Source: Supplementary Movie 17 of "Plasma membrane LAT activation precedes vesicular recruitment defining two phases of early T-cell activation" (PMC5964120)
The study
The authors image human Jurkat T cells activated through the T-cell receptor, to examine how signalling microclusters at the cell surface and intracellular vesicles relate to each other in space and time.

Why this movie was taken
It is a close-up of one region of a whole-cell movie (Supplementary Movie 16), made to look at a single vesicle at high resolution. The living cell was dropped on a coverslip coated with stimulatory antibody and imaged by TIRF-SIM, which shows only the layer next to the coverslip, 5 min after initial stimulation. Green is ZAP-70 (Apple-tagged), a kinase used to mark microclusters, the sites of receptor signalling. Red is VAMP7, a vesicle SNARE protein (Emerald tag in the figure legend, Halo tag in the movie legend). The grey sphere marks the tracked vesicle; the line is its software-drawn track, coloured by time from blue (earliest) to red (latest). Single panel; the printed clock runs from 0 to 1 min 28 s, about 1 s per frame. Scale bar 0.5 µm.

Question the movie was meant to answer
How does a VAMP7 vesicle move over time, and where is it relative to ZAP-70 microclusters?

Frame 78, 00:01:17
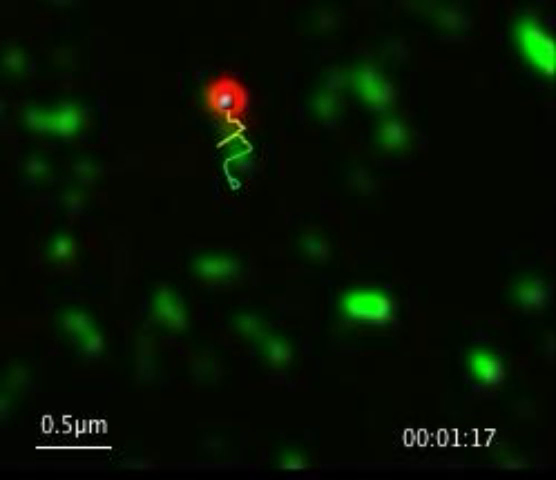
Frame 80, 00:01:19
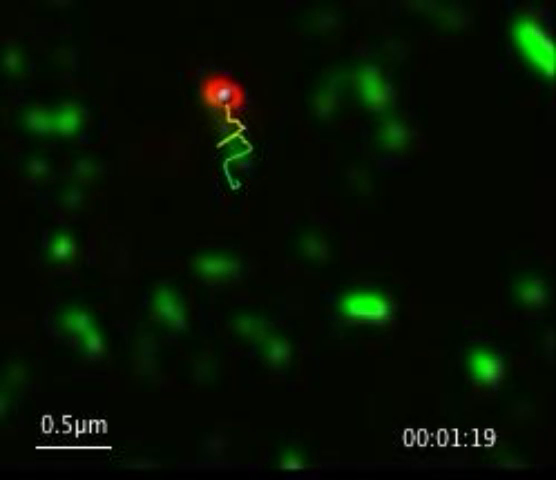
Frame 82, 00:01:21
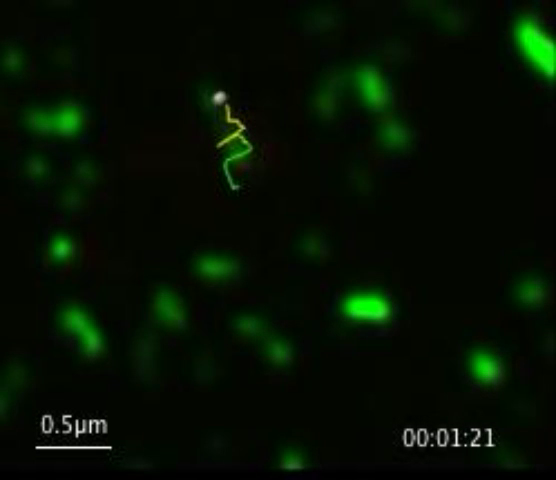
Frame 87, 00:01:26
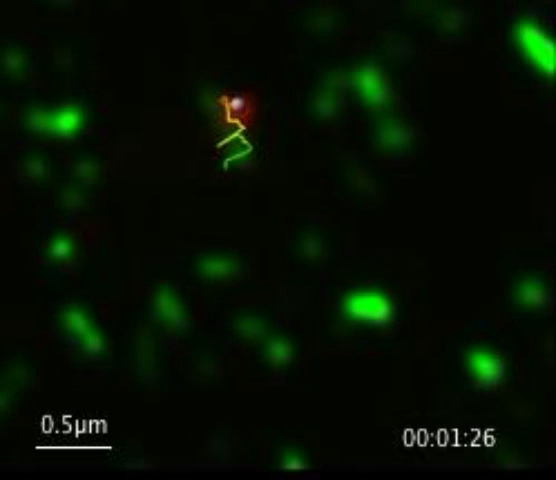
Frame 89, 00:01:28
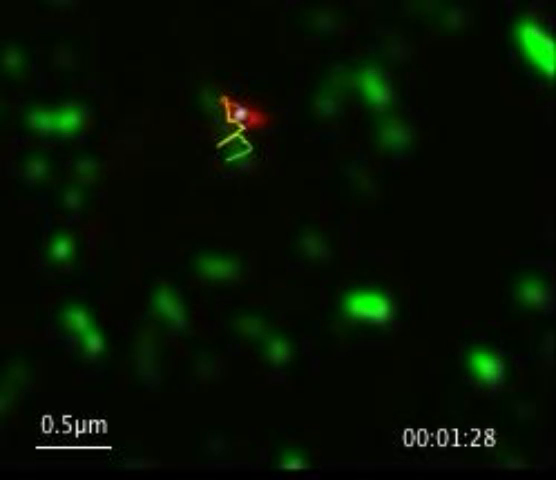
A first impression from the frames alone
A bright, stalled VAMP7 spot vanishes within one new image, then a dimmer one returns about 5 s later beside the same place. Seen: VAMP7 brightens and stays within about 0.1 µm at 1:12-1:19, is essentially gone at 1:21-1:25, then returns at 1:26 with less than half its former total, 0.1-0.15 µm from the waiting marker. Known: VAMP7 is a fusion SNARE, and TIRF excitation falls off steeply with height. Inference: the order (brighten, stall, lose signal, partly recover) fits a quick lift and incomplete descent, a transient or partial fusion that loses some VAMP7 to the membrane, or complete fusion followed by a second vesicle at the same site. New images come only about every 2.3 s, so a fusion flash could fall between them. It is the best candidate fusion event in the movie, and it occurs at a signalling site.

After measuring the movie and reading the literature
A vesicle spot blinks off, then a dimmer returns
In one live T cell, a bright, nearly still spot of the vesicle protein VAMP7 at a signalling site disappeared once between two images and a dimmer spot showed up nearby about five seconds later; the cause was not testable, and a vesicle leaving the thin imaged layer explains it at least as simply as fusion with the cell surface.

First, the limit: this is one event in one track of one cell, and the tests that would decide its cause (vesicle height, luminal pH, faster raw images) cannot be run on this movie.

What is seen is real. At the far end of an elongated ZAP-70 microcluster, a VAMP7 spot brightens and stays within about 0.07 µm for four images, about 8 s. It then loses about 99% of its displayed signal in one new image, is absent for two images, and is replaced at 1:26 by a spot with a third of the earlier total, about 0.16 µm away and moving off. ZAP-70 and background do not dip, so this is not focus loss. The movie has 39 distinct images in 89 frames, so timing is known only to about 2.3 s.

Fusion is not established. Full fusion should leave VAMP7 spreading. Red near the site did rise at that moment, but only to the east and south, and the southern patch had been equally strong 16 s earlier before fading. I cannot call that a ring or exclude a lopsided release. Partial fusion alone does not explain about 5 s of darkness, and in fibroblast lysosomes it released no membrane protein.

Exit from the thin imaged layer and entry of the same or another vesicle is the simplest reading, about 65%. The track earlier spent about 17 s nearly without red beneath the marker, so the drawn line does not prove one vesicle. In the 200 ms Movie 19, vesicles appear to move about half a micrometre within a second, and one nearly still spot fades out without a visible ring.

Against this reading: the earlier loss in this track was gradual, whereas this one was abrupt; and off-then-on events are rare. I counted 2 of 798 spot-images in Movie 21, 0 of 357 in Movie 16, 0 of 9 in Movie 18, and 0 of 61 in Movie 19 once movement is excluded. Only one of four other movies repeats it.

The source paper shows this track in Fig. 5b and has no panel after t80. It does not describe the event, but it already reports vesicle dwell and, in lattice data, loss of VAMP7 after flares, and weighs kiss-and-run against docking without fusion. VAMP7 fusion with a pH reporter is published in cytotoxic T cells. Movie 17 also could not be placed in Movie 16, though Movie 18 could, so its provenance and clock deserve caution.

What remains new is one undescribed event without a mechanism.

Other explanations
(1) Complete fusion followed by a second vesicle, about 10%. For: dwell then abrupt loss; the E and S rise at f82; VAMP7-pHuji vesicles fuse in primary CTLs. Against: no rise N or W, the S patch had been present earlier; authors saw no full collapse in their lattice data. The 2.3 s gap and clipped display make the missing ring weak evidence. (2) Transient or partial fusion losing some VAMP7, about 8%. For: dimmer return; authors suggest kiss-and-run for flares. Against: a vesicle that recloses should stay visible in place, so it does not alone explain about 5 s of darkness; in wild-type fibroblast lysosomes partial release delivered no membrane protein. (3) Other, including rendering, skipped images or a track joining unrelated vesicles, about 17%. For: 39 images in 89 frames, Movie 17 not found in Movie 16. Against: green kept updating, so it is not a blank image. Bleaching alone does not predict the return.

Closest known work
Nearest is PMC5964120 (opened, source): VAMP7 vesicles in Jurkat cells dwell at microclusters, lose VAMP7 after flares, kiss-and-run discussed; it does not mention this loss and return. PMC7916135 (opened): Jurkat TIRF, LAT and VAMP7 vesicles appearing and moving in the evanescent field, one image per 5 s; no fusion readout. PMC6692471 (opened): VAMP7-pHuji in primary CTLs, fusion called from sudden granzyme loss plus VAMP7-pHuji rise; it has the reporter missing here. PMC439782 (opened): partial lysosome fusion in fibroblasts with no membrane-protein release, puncta kept after full fusion. PMC4217495: abstract only. Left as new: only the single undescribed event, with no shown mechanism.

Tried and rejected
The first detector failed its positive control because the grey marker contaminated red; its zeros were discarded. The rebuilt one recovers the f80 event but also flags f8, where a spot remains within 0.5 µm, so flags need that check. A rise in the averaged ring at f82 looked like spreading; by quadrant it was E and S only, so unresolved rather than evidence of a ring. No comparable spot was found within 0.5 µm at f82 or by eye in the field. The first Movie 21 count crashed and was rerun with changed settings. Template matching to see the event in the whole cell failed for Movie 17 while its Movie 18 control worked. Not possible here: height, luminal pH, raw data.

